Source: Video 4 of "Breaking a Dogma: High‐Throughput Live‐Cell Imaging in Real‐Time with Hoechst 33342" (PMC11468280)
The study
The authors test whether a low dose of the DNA dye Hoechst 33342, added before imaging, can be used to count adherent cells during time-lapse recordings lasting days, and try it in several applications.

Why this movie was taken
It is the example of following viral transduction over time. Primary human retinal pigment epithelial (RPE) cells (1 × 10^4 seeded per well) were given 14 nM Hoechst and AAV2-CMV-GFP (top) or AAV6-CMV-GFP (bottom), at a multiplicity of infection of 25,000. Left: fluorescence, with Hoechst-stained nuclei in blue and GFP, the reporter carried by the virus, in green. Outlines mark software-gated nuclei: yellow, GFP-negative; red, GFP-positive (above an intensity threshold). Right: scatter plots of mean Hoechst (x) against mean GFP (y) for the gated nuclei; the green box is the GFP-positive gate, with its percentage printed. 4× objective, one image every 30 min for 120 h; the printed clock runs from 0:00:00 to 120:00:01 (hours first). Scale bar shown; its length is not given in the available text.

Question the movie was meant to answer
When, and in what fraction of cells, does GFP signal appear with each AAV serotype, if at all?

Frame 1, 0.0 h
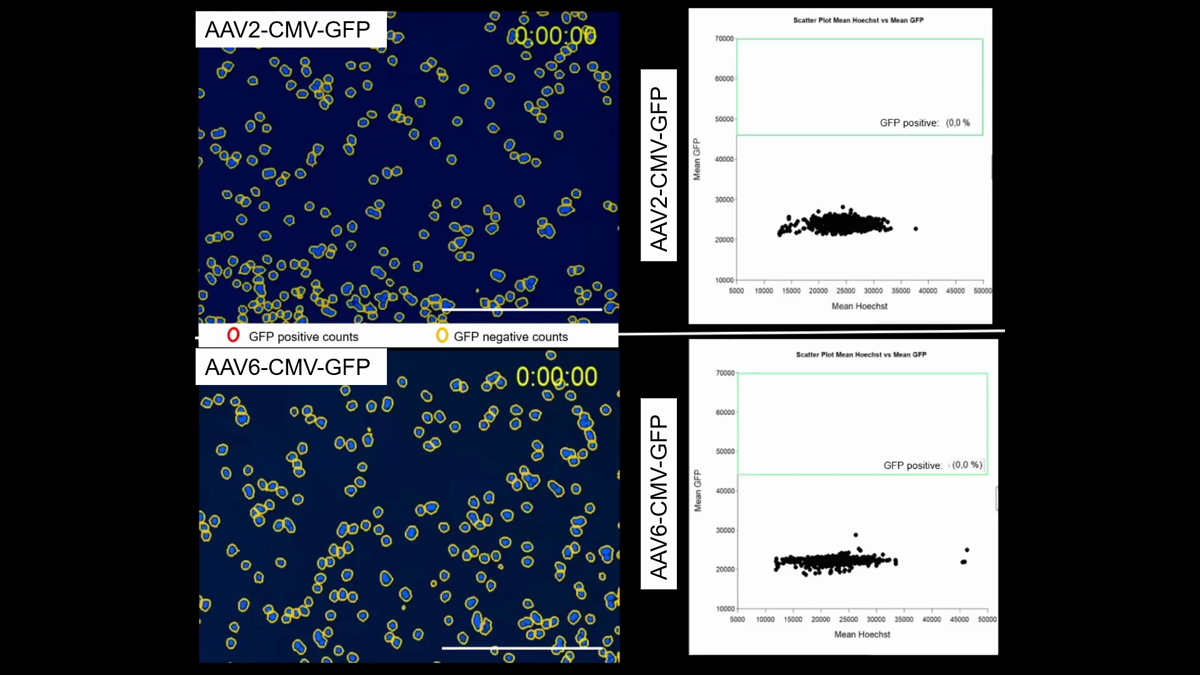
Primary RPE cells, the pigmented epithelium that supports photoreceptors in the eye, are being asked to take up and express a viral transgene. From other work, AAV2 attaches mainly through heparan sulfate, while AAV6 can use sialic acid as well as heparan sulfate. Both are then endocytosed and trafficked to the nucleus, where the capsid releases a genome, conventionally single-stranded, that must become double-stranded before the CMV promoter can drive GFP. The reporter therefore marks the end of this chain rather than viral entry, and differences between serotypes probably reflect how well the capsid binds, traffics and uncoats. Hoechst in the DNA minor groove marks every nucleus, giving the denominator for the GFP-positive fraction.

At time zero no cell has detectable expression: every visible nucleus is gated negative, and both plots read 0.0%. Mean GFP sits in a flat band near 20,000–28,000, well below the gates at about 44,000–46,000, so this is the baseline, probably autofluorescence plus camera and medium background. Hoechst intensity varies severalfold, likely from differences in DNA content, chromatin compaction and dye uptake. The cells are subconfluent, lying singly or in small clusters, with a denser patch in the AAV2 field, so they have room to spread or divide.

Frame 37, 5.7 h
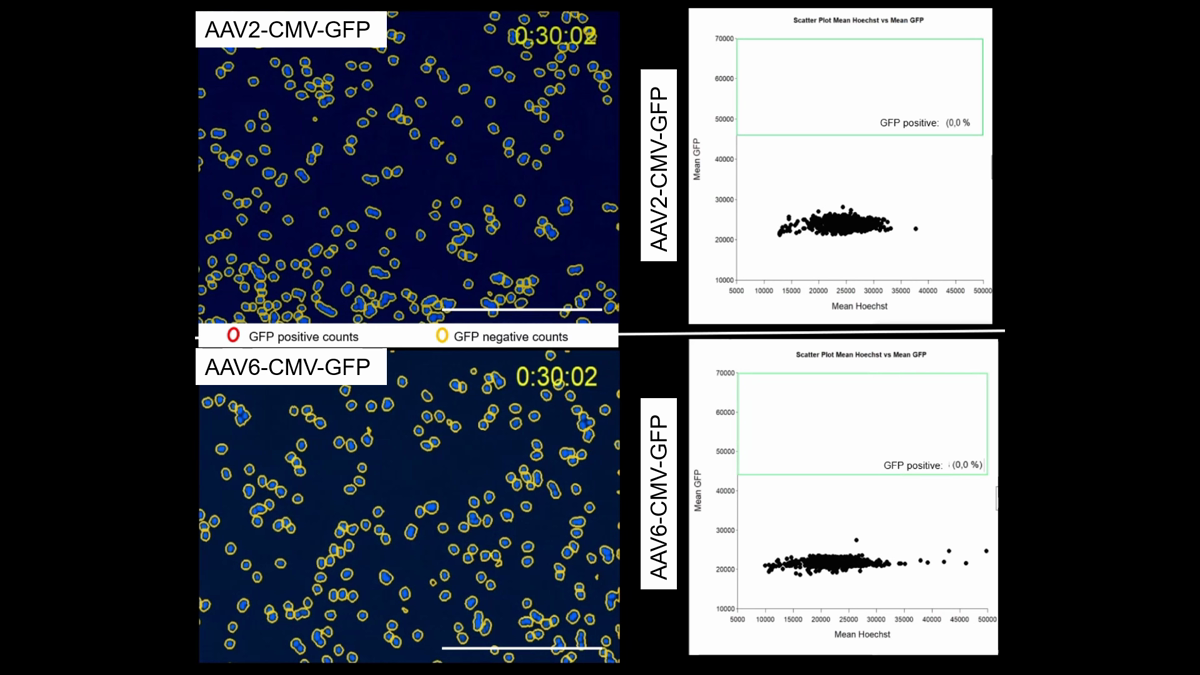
By the printed clock only 30 minutes have passed, and no cell expresses detectable GFP with either serotype: every outlined nucleus is still negative and both gates read 0.0%. That fits the biology, because even fast-entering AAV typically needs many hours to traffic, uncoat, form double-stranded DNA and build up fluorescent protein. Capsids are probably still binding and being endocytosed, which this movie cannot show.

The RPE cells have moved slightly, and some neighbouring nuclei in the AAV2 field now share one outline, so close contacts may be undercounted. In the AAV6 plot GFP remains at baseline, while a few nuclei extend the Hoechst tail towards 50,000. The main cloud has not shifted to higher Hoechst, which argues against a general rise in dye uptake; the outliers may be condensed nuclei of dying or dividing cells, or overlapping nuclei. The AAV2 plot looks identical to time zero despite the changed nuclei, so it probably has not been updated and adds no independent evidence.

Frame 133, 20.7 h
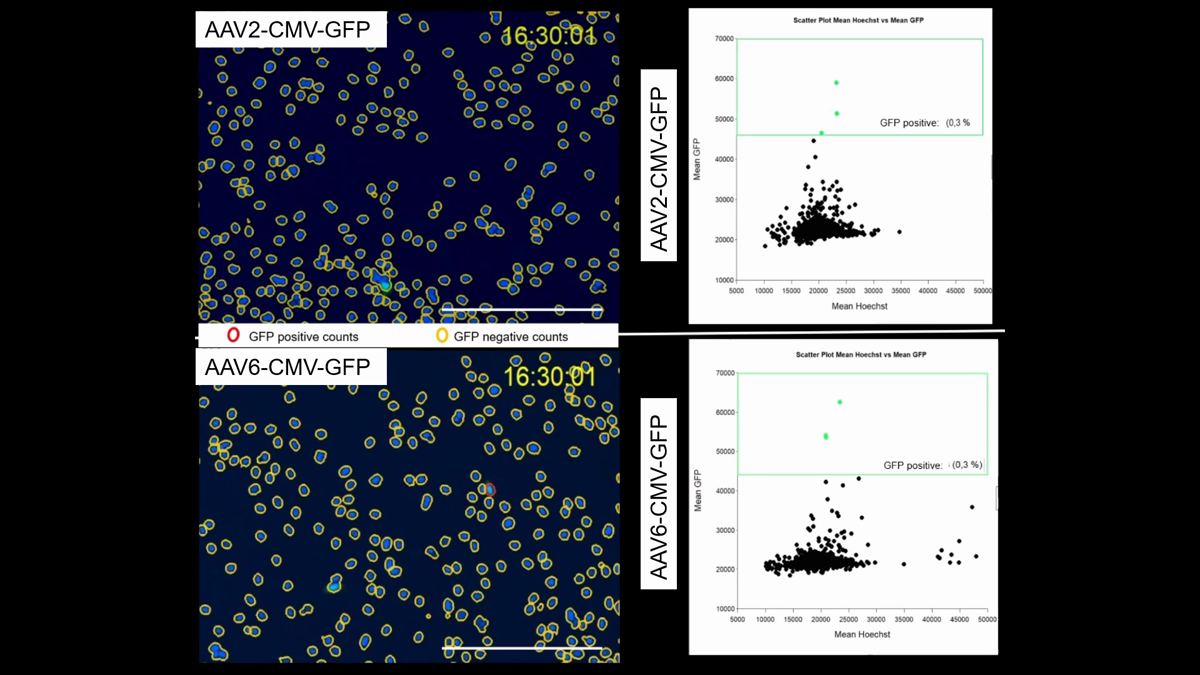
The first RPE cells have completed the route from capsid to protein and begun expressing the transgene with both serotypes. By the printed clock, GFP stays at baseline through 8.5 h and a few nuclei rise above it by 11 h. The first gated positive appears in the AAV6 plot at 11.5 h and in the AAV2 plot at about 15 h; both read 0.3% at 16.5 h. The plots do not step in time with the clock, so these onsets are good only to a few hours. In the cell images, an AAV2 nucleus is clearly GFP-bright by 14.5 h and two AAV6 nuclei are gated positive at 15.5 h. With two or three positives each among roughly 1,000 plotted nuclei, AAV6's small lead is not a meaningful difference. An early onset is plausible, since an engineered AAV2 already gives strong GFP in a human RPE line by 12 h (PMC10818700).

Most cells remain near 20,000–22,000 while a plume climbs towards the gate, so expression is starting asynchronously, not through a shared background rise. Cells probably differ in genomes delivered, uncoating and second-strand synthesis. A GFP-bright nucleus in each field is still called negative; each shares an outline with dimmer neighbours, which probably averages its GFP down. Most risers have mid-range Hoechst, so condensed nuclei are an unlikely general explanation.

Nuclei have increased from 193 to about 210 in the imaged AAV2 field and from 177 to about 190 with AAV6, consistent with some division. Hoechst clouds have shifted lower in both cultures, perhaps through nuclear flattening as cells spread, or dye redistribution or bleaching.

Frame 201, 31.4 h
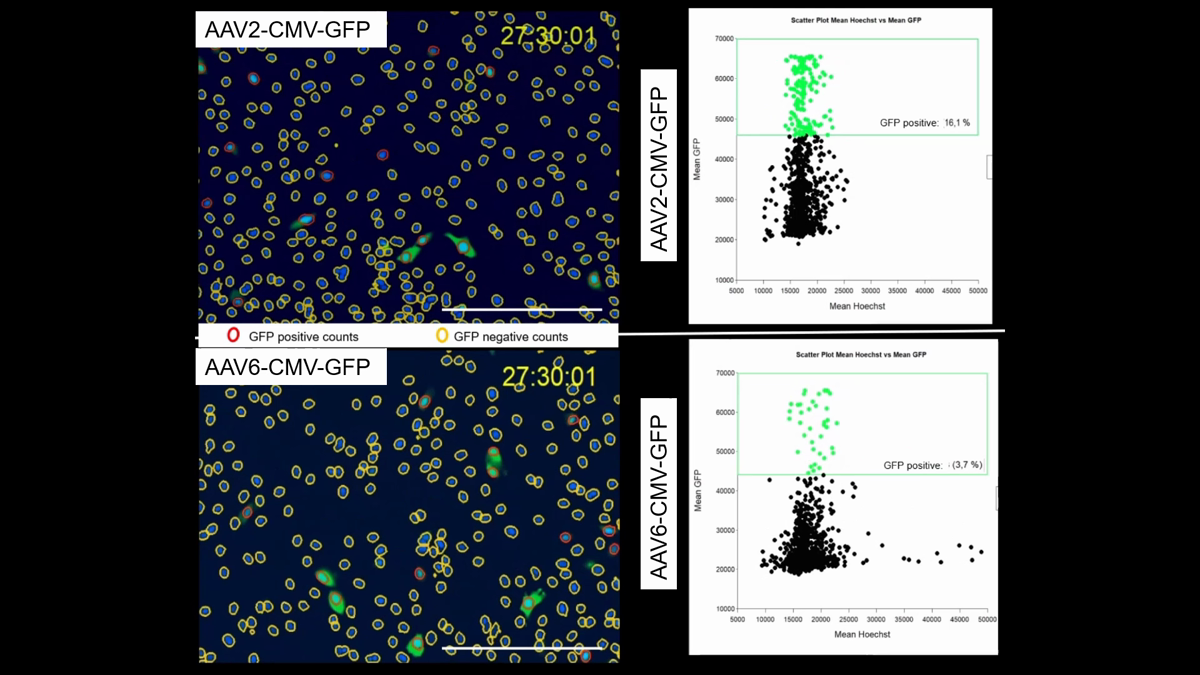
Transgene expression is now spreading through the RPE cells, and in the imaged fields the two cultures look alike: by the printed clock about 6% of nuclei are gated positive in each at 27.5 h (14 of 233 with AAV2, 13 of 203 with AAV6). The plots, which pool roughly 1,000 nuclei, instead read 16.1% for AAV2 and 3.7% for AAV6. Both have stepped ahead of the clock, to 30.5 h or later, so part of AAV2's excess over its own field is later time. AAV6's plot falls below its own field, so that field is probably richer than the rest of the well, or outlines and plot are gated differently. An AAV2 lead is likely, but its size is uncertain.

Below the gate, AAV2 cells form a continuous column from baseline upward, suggesting many more are accumulating GFP, whereas most plotted AAV6 cells remain low. AAV2 is probably delivering transcribable genomes to more cells; binding, trafficking and uncoating cannot be separated here. The brightest cells fill with GFP out to their processes, and values stop near 65,500, probably detector saturation.

Two early AAV6 expressers each become close pairs of similarly bright cells between about 19.5 and 22 h, suggesting division that shares GFP between daughters. Hoechst drifts lower in both cultures, including GFP-negative nuclei, so expression is not its cause.

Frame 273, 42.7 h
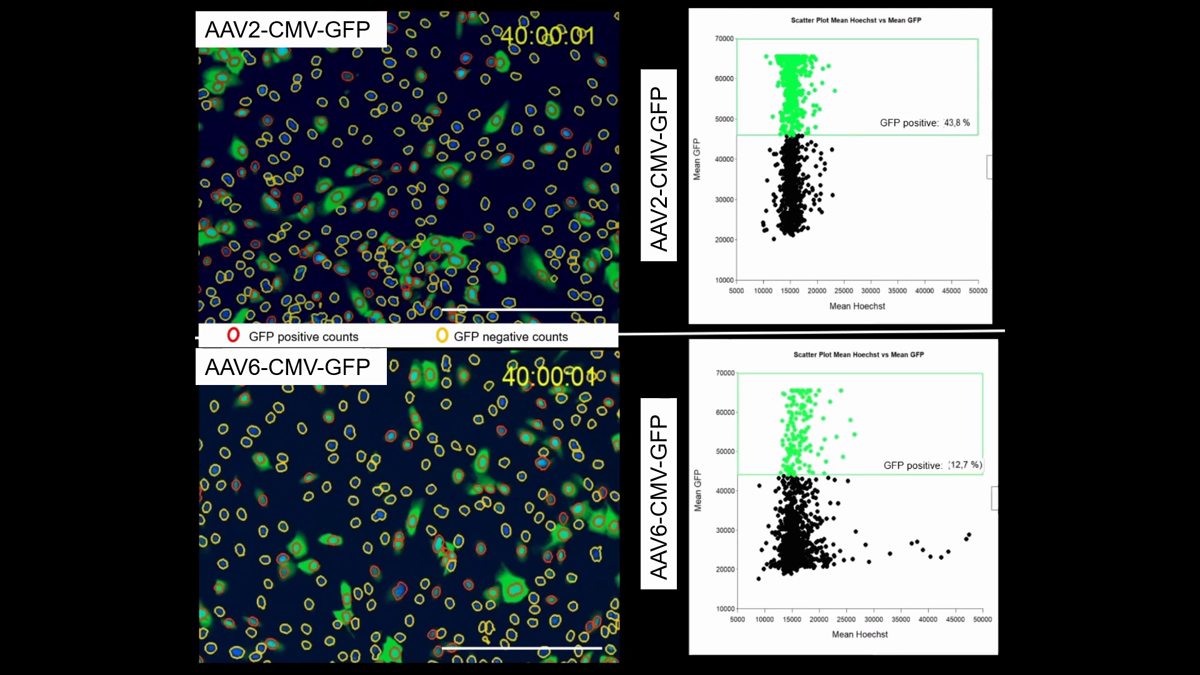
More RPE cells are building enough GFP to cross the gate in both cultures: at 40 h by the printed clock, about 37% of imaged AAV2 nuclei and 31% of imaged AAV6 nuclei are positive, up from about 6% in each at 27.5 h. The plots separate the serotypes far more, with AAV2 rising from 16.1% to 37.1% and then 43.8%, while AAV6 goes from 3.7% to 12.7%. Counted in plot steps, AAV2 slows from roughly 2 to 1.5 percentage points per hour, and AAV6 climbs almost steadily near 0.75. The plots now lead the clock by about 2.5 h for AAV6 and at least 4.5 h for AAV2, so the same printed hour does not compare equal ages. That cannot explain why the AAV6 field is more than twice as positive as its plot; local richness or different gating remains likely.

AAV vectors do not normally replicate without helper functions, so new positives probably reflect delayed expression from the original dose, with some inheritance through division, rather than cell-to-cell spread. Bright cells border negative ones in both cultures, consistent with cell-to-cell differences in genome processing.

More AAV2 nuclei pile up near 65,500, so their brightest expression can no longer be ranked. The AAV6 high-Hoechst nuclei stay GFP-low, consistent with dying cells that do not express.

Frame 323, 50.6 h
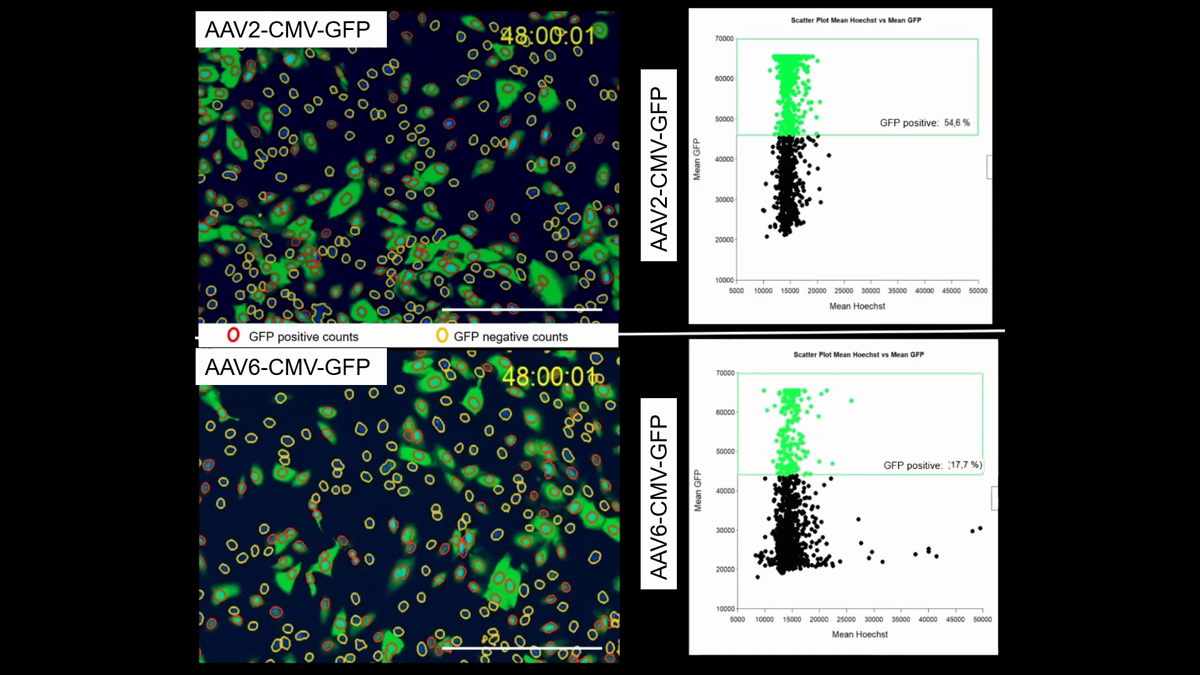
The RPE cells keep converting to visible expression: at 48 h by the printed clock, 128 of 264 imaged AAV2 nuclei (48%) and 94 of 211 imaged AAV6 nuclei (45%) are positive. The AAV2 plot, at least 5 h ahead of the clock, passes halfway and reads 54.6%, while the AAV6 plot reads only 17.7%. The serotype gap therefore lies mainly in the larger plotted population, not in these fields.

Counted in plot steps, AAV2's remaining negatives cross at a fairly constant rate of about 2.5% per hour over the last two intervals, against about 0.8% for AAV6. AAV2's recent slowing in percentage points therefore needs only a shrinking negative pool, not the exhaustion of readily transduced cells, although division and death could also shift these fractions.

The lower edge of the AAV2 cloud has lifted from about 19,000 to nearly 23,000 while cells pile up at the detector ceiling, suggesting that many "negatives" are slow accumulators, though haze from bright neighbours could add to it. AAV6 keeps a dense low-GFP population near 20,000. Bright cells in both cultures still extend processes and move, so strong expression has not obviously disabled them.

The AAV6 high-Hoechst tail fluctuates from image to image, which favours transient condensation, overlap or debris over a stable dying population.

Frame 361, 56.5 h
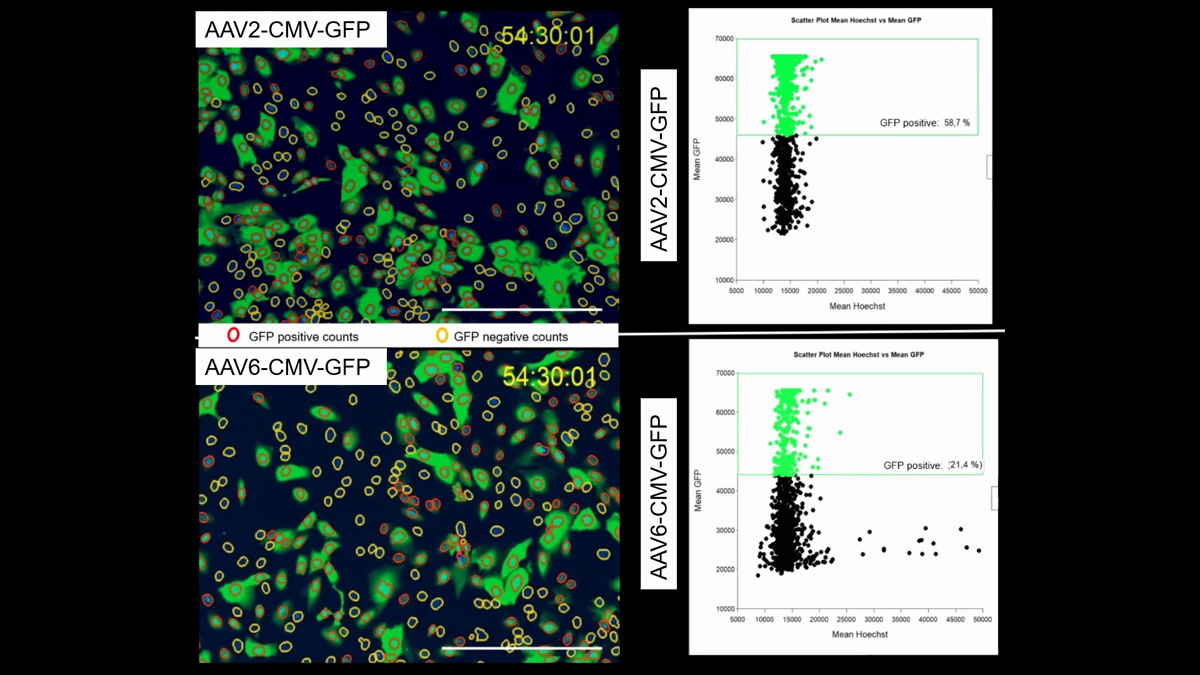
AAV2-treated RPE cells are converting more slowly, while AAV6 keeps its pace. In the imaged fields, positives reach 57% with AAV2 and about 50% with AAV6 at 54.5 h by the printed clock, from about 48% and 45% at 48 h. In the plots, AAV2 goes from 54.6% to 58.7% and AAV6 from 17.7% to 21.4%. Counted in plot steps, AAV2's remaining negatives now cross at roughly 1.4% per hour, down from about 2.5%, against a steady 0.7% for AAV6. A shrinking negative pool alone therefore no longer explains AAV2's plotted slowing.

The remaining AAV2 negatives are probably enriched for cells with few active genomes. Division could also dilute GFP or add negative cells; the imaged AAV6 nuclei rise from 211 to 222 over this interval, while AAV2 stays near 265. Expression need not be ending, because cells at the detector ceiling could still be gaining GFP unseen.

Bright cells remain motile: an AAV6 cell extends and remodels long, thin processes within hours, so GFP accumulation has not visibly halted its cytoskeletal activity.

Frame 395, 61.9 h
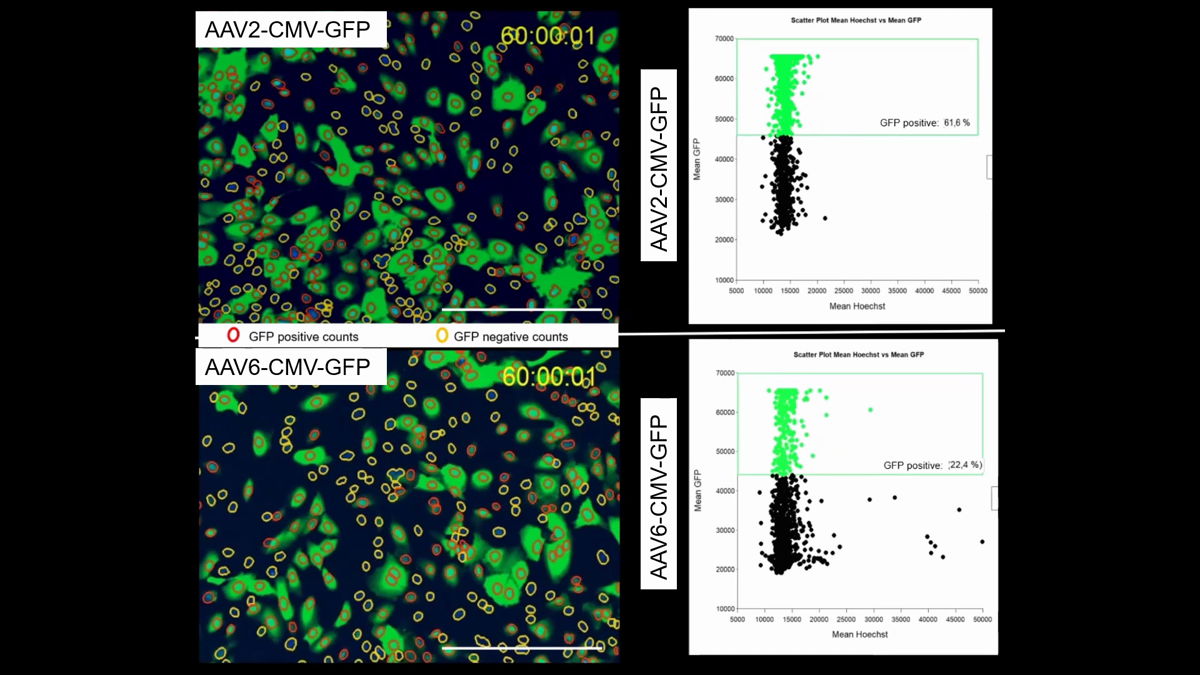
The AAV6-treated RPE cells have nearly stopped adding net positives, while AAV2 cells keep converting slowly. In the plots, AAV2 rises from 58.7% at 54.5 h by the printed clock to 61.6% at 60 h, with about 1.3% of its negatives crossing per hour. AAV6 reaches 22.1% by 55 h, then stays between 21.8% and 22.4%, a range too small to call growth. The imaged fields agree on the trend though not on the level for AAV6: AAV2 nuclei go from 57% to about 61% positive, and AAV6 from about 50% to 52–53%. The steady AAV6 pace has therefore broken.

This need not mean that AAV6 transcription has ended, because many negatives still spread up to the gate and could be accumulating GFP. New crossings may be balanced by division of untransduced cells or by GFP dilution; alternatively, few remaining cells may carry active genomes. Tracking lineages would be needed to decide.

GFP-filled cells keep remodelling: with AAV6, a thin GFP-filled thread linked to a nucleated cell body shortens within about three hours as that body moves back towards a neighbouring cluster, consistent with retraction of a long trailing process.

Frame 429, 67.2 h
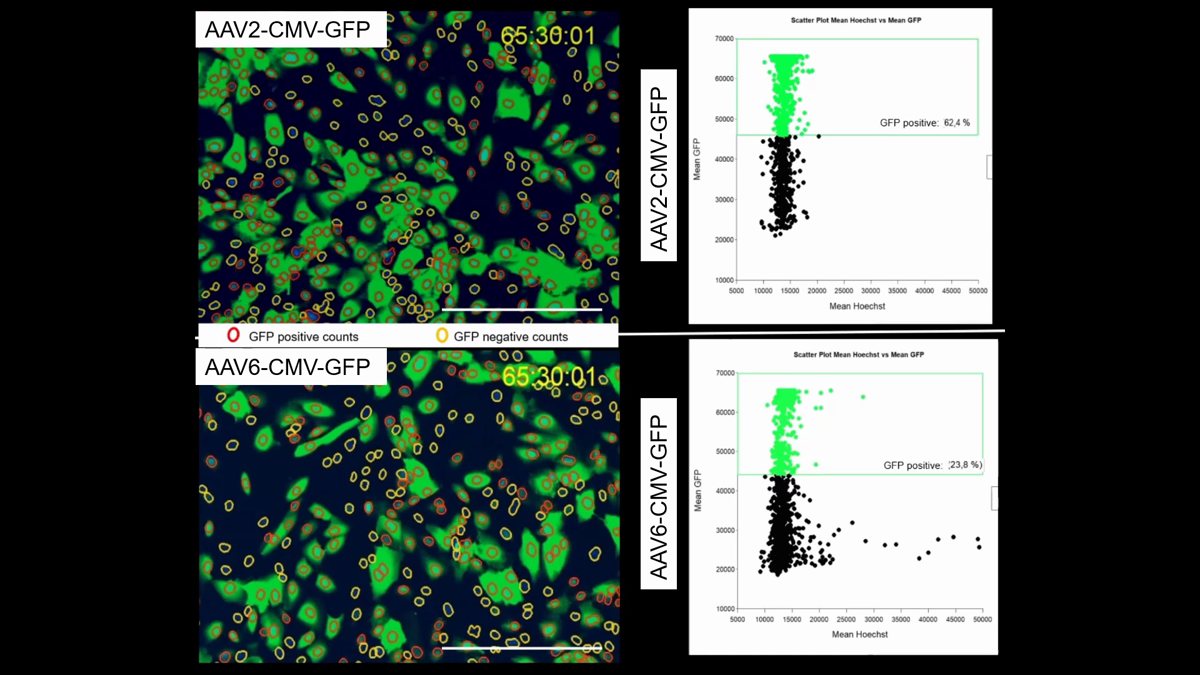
Both RPE cultures are gaining GFP-positive cells only slowly. In the plots, AAV2 rises from 61.6% at 60 h by the printed clock to 63.1% at 63.5 h, then slips to 62.4% at 65.5 h. That dip is too small to show loss of expression; cells near the gate, or slight changes in nuclear outlines, could cause it. AAV6 goes from 22.4% to 23.8%, wavering by nearly a point, but every later reading lies above its previous plateau. In the imaged fields, positives reach about 63% with AAV2 and 56% with AAV6 by 63.5 h, both above their 60 h values. AAV6's net conversion has therefore probably slowed rather than stopped.

The AAV2 plot still holds about 2.6 times the AAV6 fraction, but the fields differ by only a few points, and nuclei still span baseline to gate in both plots. Slow accumulation offset by division or dilution remains possible alongside a lack of active genomes.

Strong expressers stay dynamic: one oval AAV6 cell stretches into a long spindle over about five hours, probably by extending protrusions while migrating.

